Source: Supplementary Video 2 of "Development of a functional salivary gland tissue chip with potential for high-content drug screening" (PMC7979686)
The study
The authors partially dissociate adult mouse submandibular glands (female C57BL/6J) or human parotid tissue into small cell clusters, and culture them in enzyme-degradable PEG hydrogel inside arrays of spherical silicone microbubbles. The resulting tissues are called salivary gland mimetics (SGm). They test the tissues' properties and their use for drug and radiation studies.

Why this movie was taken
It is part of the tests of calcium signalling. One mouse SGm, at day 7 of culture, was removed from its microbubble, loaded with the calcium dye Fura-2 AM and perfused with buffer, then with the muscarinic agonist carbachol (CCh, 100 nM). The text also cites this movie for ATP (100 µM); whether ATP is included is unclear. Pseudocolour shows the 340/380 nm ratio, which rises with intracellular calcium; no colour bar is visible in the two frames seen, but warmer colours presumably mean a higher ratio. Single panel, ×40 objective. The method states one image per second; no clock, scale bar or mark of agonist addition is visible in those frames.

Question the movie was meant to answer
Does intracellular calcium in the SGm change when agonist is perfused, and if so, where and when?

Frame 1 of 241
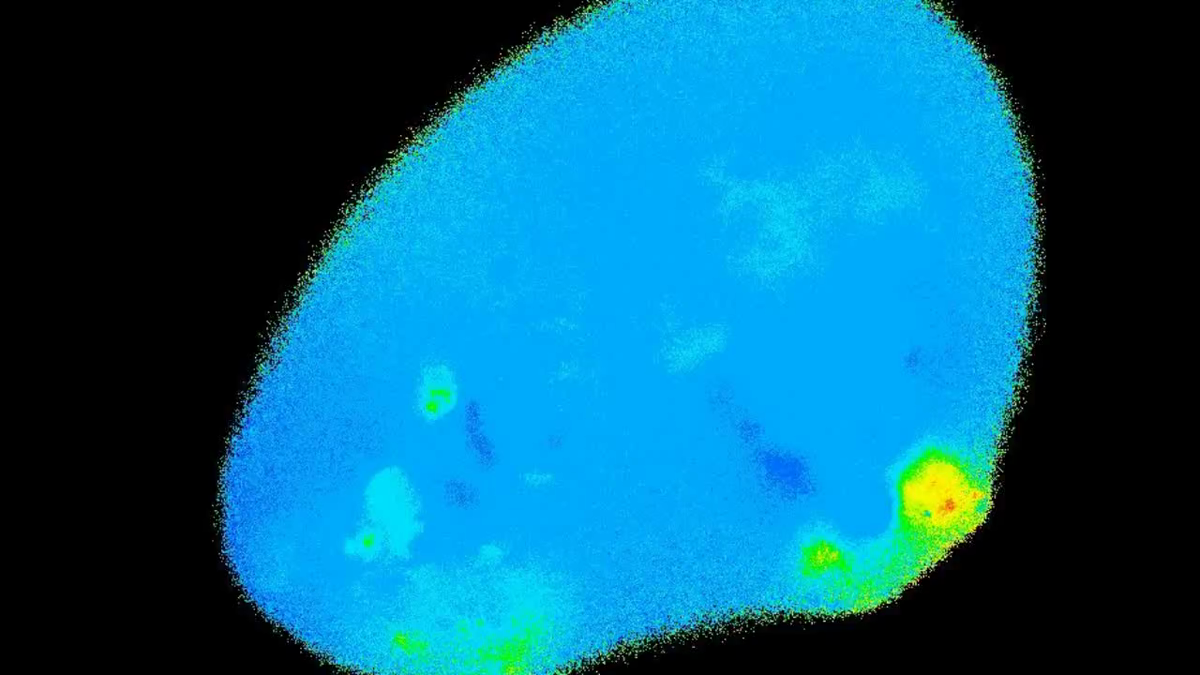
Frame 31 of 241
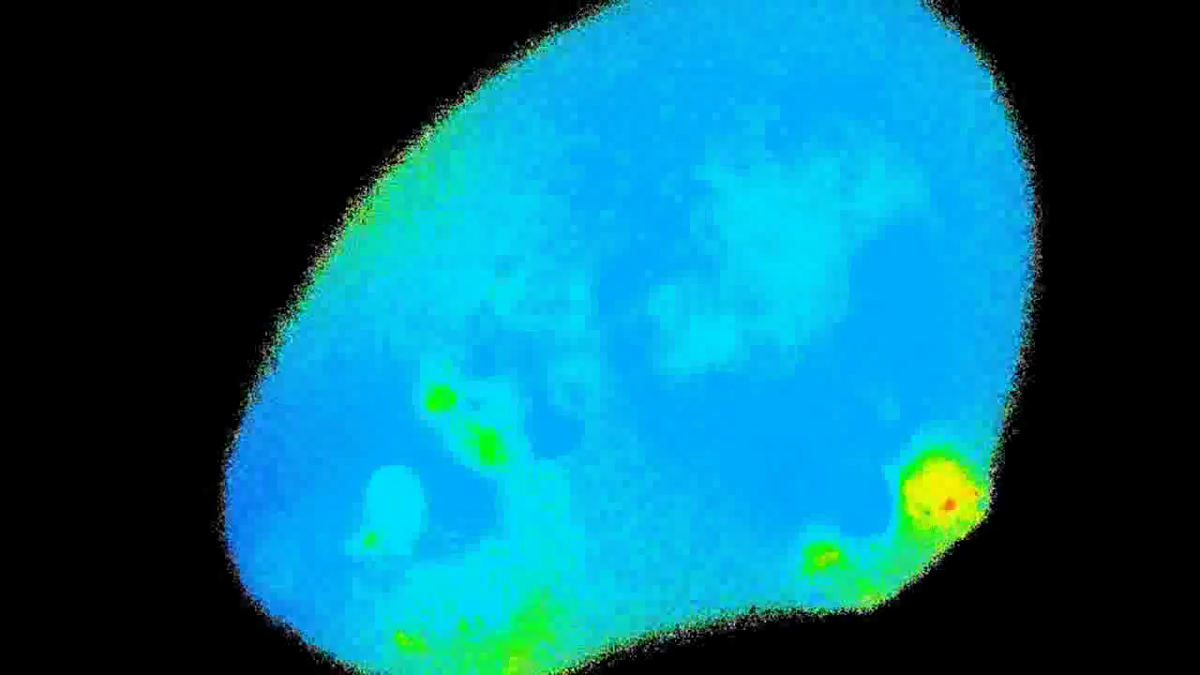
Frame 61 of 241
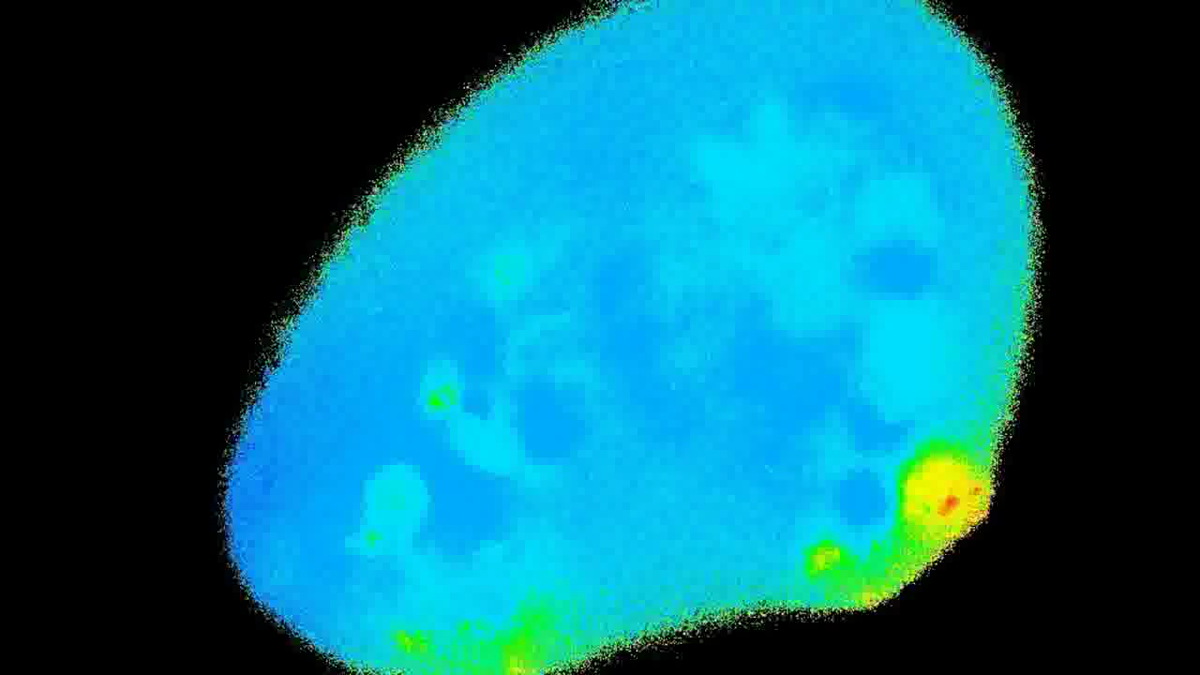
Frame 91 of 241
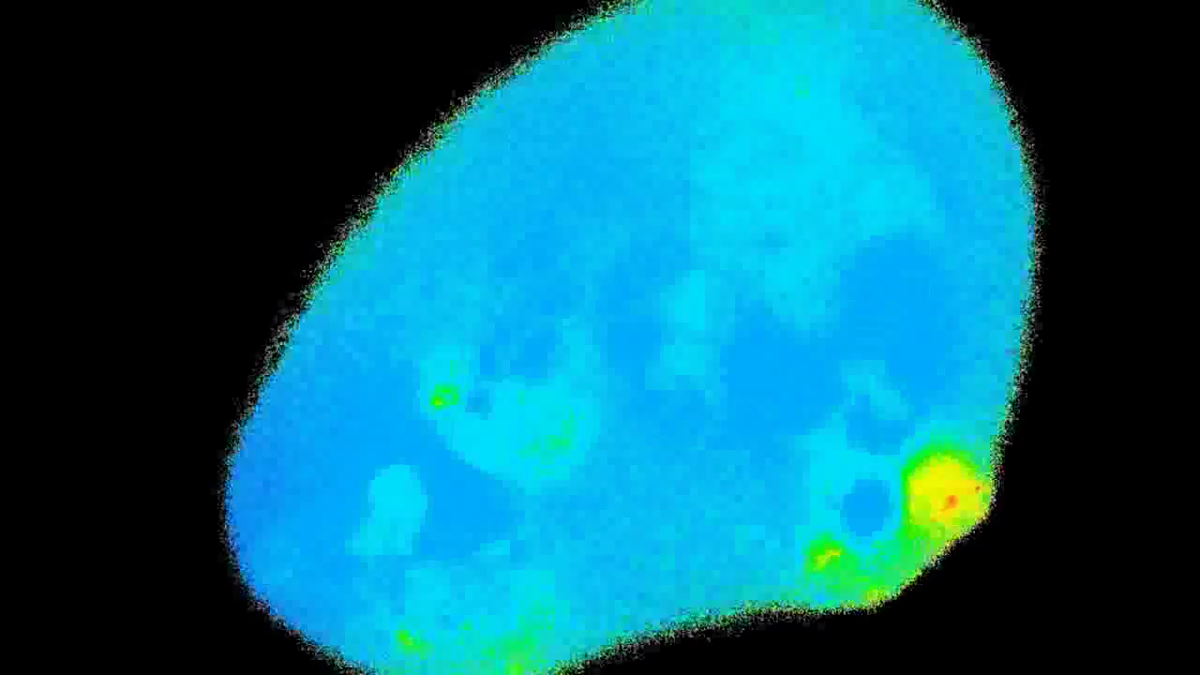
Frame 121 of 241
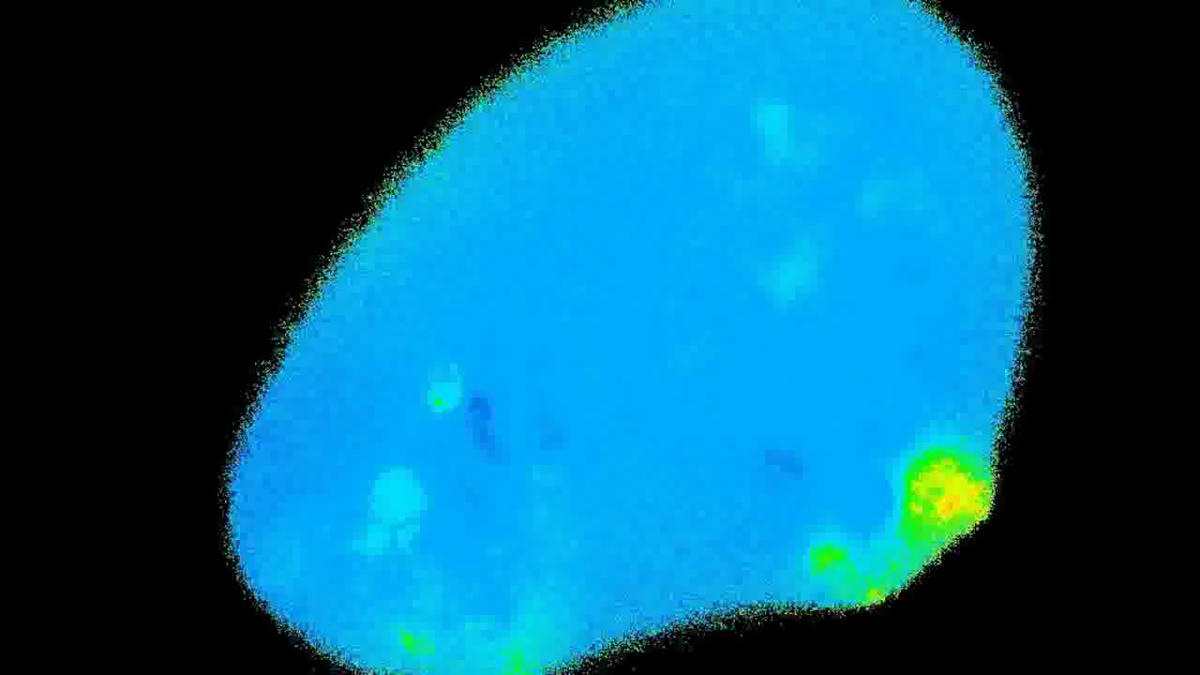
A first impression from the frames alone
Quiet rounded groups fire later with the strongest interior pulses, so they are not non-responders. At frames 49-62 a rounded group near the far flank sits at baseline inside raised tissue. At frame 69 that same place holds one of the highest interior ratios. The compact interior group behaves alike: it is a low disc around frames 55-69 and an intense round spot at 83. My notes read such discs as poorly sensitive or poorly reached by agonist. These two instead look poised or refractory, with stores filling while neighbours hold a shallow plateau, and then discharging all-or-none. In other cells IP3 receptors are known to recover from calcium inhibition and to fire regeneratively; applying that here is inference. It suggests two response modes in one tissue: discs that spike and surrounding cells that stay raised. The discs could be acinus-like units, but this is a guess.

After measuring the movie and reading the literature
Quiet patches are gaps between repeated calcium pulses
Two dark round patches in a drug-stimulated salivary tissue do light up later, but both had already fired about as strongly 30-40 frames earlier, so they are roughly cell-sized spots seen in a pause between repeated calcium pulses, not late starters.

The tests that would settle mechanism (raw 340/380 traces, a store indicator, a cell-type stain) cannot be run on this pseudocolour movie. What can be tested is the order of events, and it goes against the first reader.

Salivary cells given a low dose of a muscarinic agonist often release calcium, clear it and release it again. The reader saw two round patches at baseline inside raised tissue that later lit up, and proposed poised cells that discharge late and hardest.

The dark-to-bright sequence is real in both. The flank patch is at baseline at 45-62 and bright at 68-69; the interior patch is at baseline at 55-62 and bright at 83-87. The late bright pixels lie inside the dark outlines (99% and 90%) and the tissue barely moves.

But 2 of 2 patches had already fired: the flank one at 38-39, the interior one at 33-40 and 44-46, with slightly higher peaks. This holds inside the exact footprint of the later pulse. The reader began at frame 49, just after the first pulses ended. The strongest interior event is a third site at 196-202. Only about 2 of 10 dark places turn green later, and being dark hardly predicts firing (0.033 against 0.025 of pixels).

So the dark patch is a pause between pulses. I claim this for these two discs only: of five green sites, three repeat and two fire once, and 71% of green pixels never fire again from baseline. That they are not non-responders stands. A refractory pause fits but is untested. Using the figure's scale bar, the patches are about 11-14 um wide, close to one cell; published areas are 212 um2 per acinar cell and 1,150 um2 per lobule, so acinus-sized units are unlikely. 'Spiking' against 'plateau' is weak evidence, because the colour scale is non-linear and widefield light blends depths (inference).

The paper holds much of this. Fig. 4d iii appears to show the interior patch at its early discharge as the 'peak phase', and Fig. 4f plots several carbachol peaks at day 7, though one Fig. 4f peak near 153 s has no partner in my interior trace. The text read does not discuss it. In living mouse gland, weakly stimulated regions respond repeatedly beside quiescent ones (PMC8352588). The human movie shows no repeated large pulses (0 of 2,141 sampled pixels, against 60 of 2,920 in mouse).

Verdict: a real sequence, misread as late firing; repeated pulsing of a known kind.

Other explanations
1. Late first responders: excluded for both discs (2 of 2 fired before frame 48). Under 3%.
2. Bright spots from neighbours or drift: 90-99% of late bright pixels lie in the low disc; drift about 2 px. Under 5%. Overlap with cells at another depth in widefield is not excluded, about 10%.
3. Two response modes (spiking cells v plateau cells): for it, the surround stays cyan while the discs spike; against it, widefield blending can make many unsynchronised cells look like a plateau, the palette exaggerates cyan-to-green steps, and only about 2 of 10 low discs spike. Needs raw ratios and a cell stain, neither available. About 15%.
4. Compression or palette artefact alone: pulses recur in one outline for 2-9 frames, off the 12-frame cycle. About 3%.
5. Poorly sensitive or poorly reached cells: excluded for these two, but still the simplest reading for the 8 or so low places that never turn green, such as (780,395).

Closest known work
PMC8352588 (opened), nearest: mouse submandibular gland in vivo. Says isolated acinar cells at low agonist oscillate at 5-8 per min, and that at 1 Hz nerve stimulation activity is sporadic, responding regions 'tending to give multiple responses while non-responding regions remained quiescent'. Same: sporadic, local, repeated responses beside silent regions. Differs: nerve stimulation, live gland, seconds-scale events; here cultured tissue, bath CCh, pauses of 30-39 frames. Left as new: only the slow, unsynchronised timing in two cell-sized spots of cultured tissue.
PMC12373179 (opened), HEK293 with carbachol: interval between spikes = spike duration + refractory period + random wait. Same: a mechanism that would give a baseline pause then a full spike. Differs: not salivary; not tested here.
PMC6203801 (opened): intravital secretory-gland imaging; my word search returned only a reference list, so not a test.
PMC5310762 (search abstract only): HSY salivary duct cells, coupled calcium and IP3 oscillations.
PMC10940492 (search abstract only): oscillatory Cl- currents, mouse submandibular acinar cells.

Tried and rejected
Late first responders among low discs: 0 of about 10 places reach green for the first time in the 63-100 window. Low pixels enriched for later firing: barely (0.033 v 0.025) and reversed after frame 100. Drift and neighbour spill: rejected. Stepped palette as sole cause: not supported, but the scale is non-linear. Same behaviour in human Video 4: no repeated large pulses, weak small ones not excluded. Exact match of Fig. 4f to the interior ROI: not shown. Raw 340/380, ER and stain tests: not available.

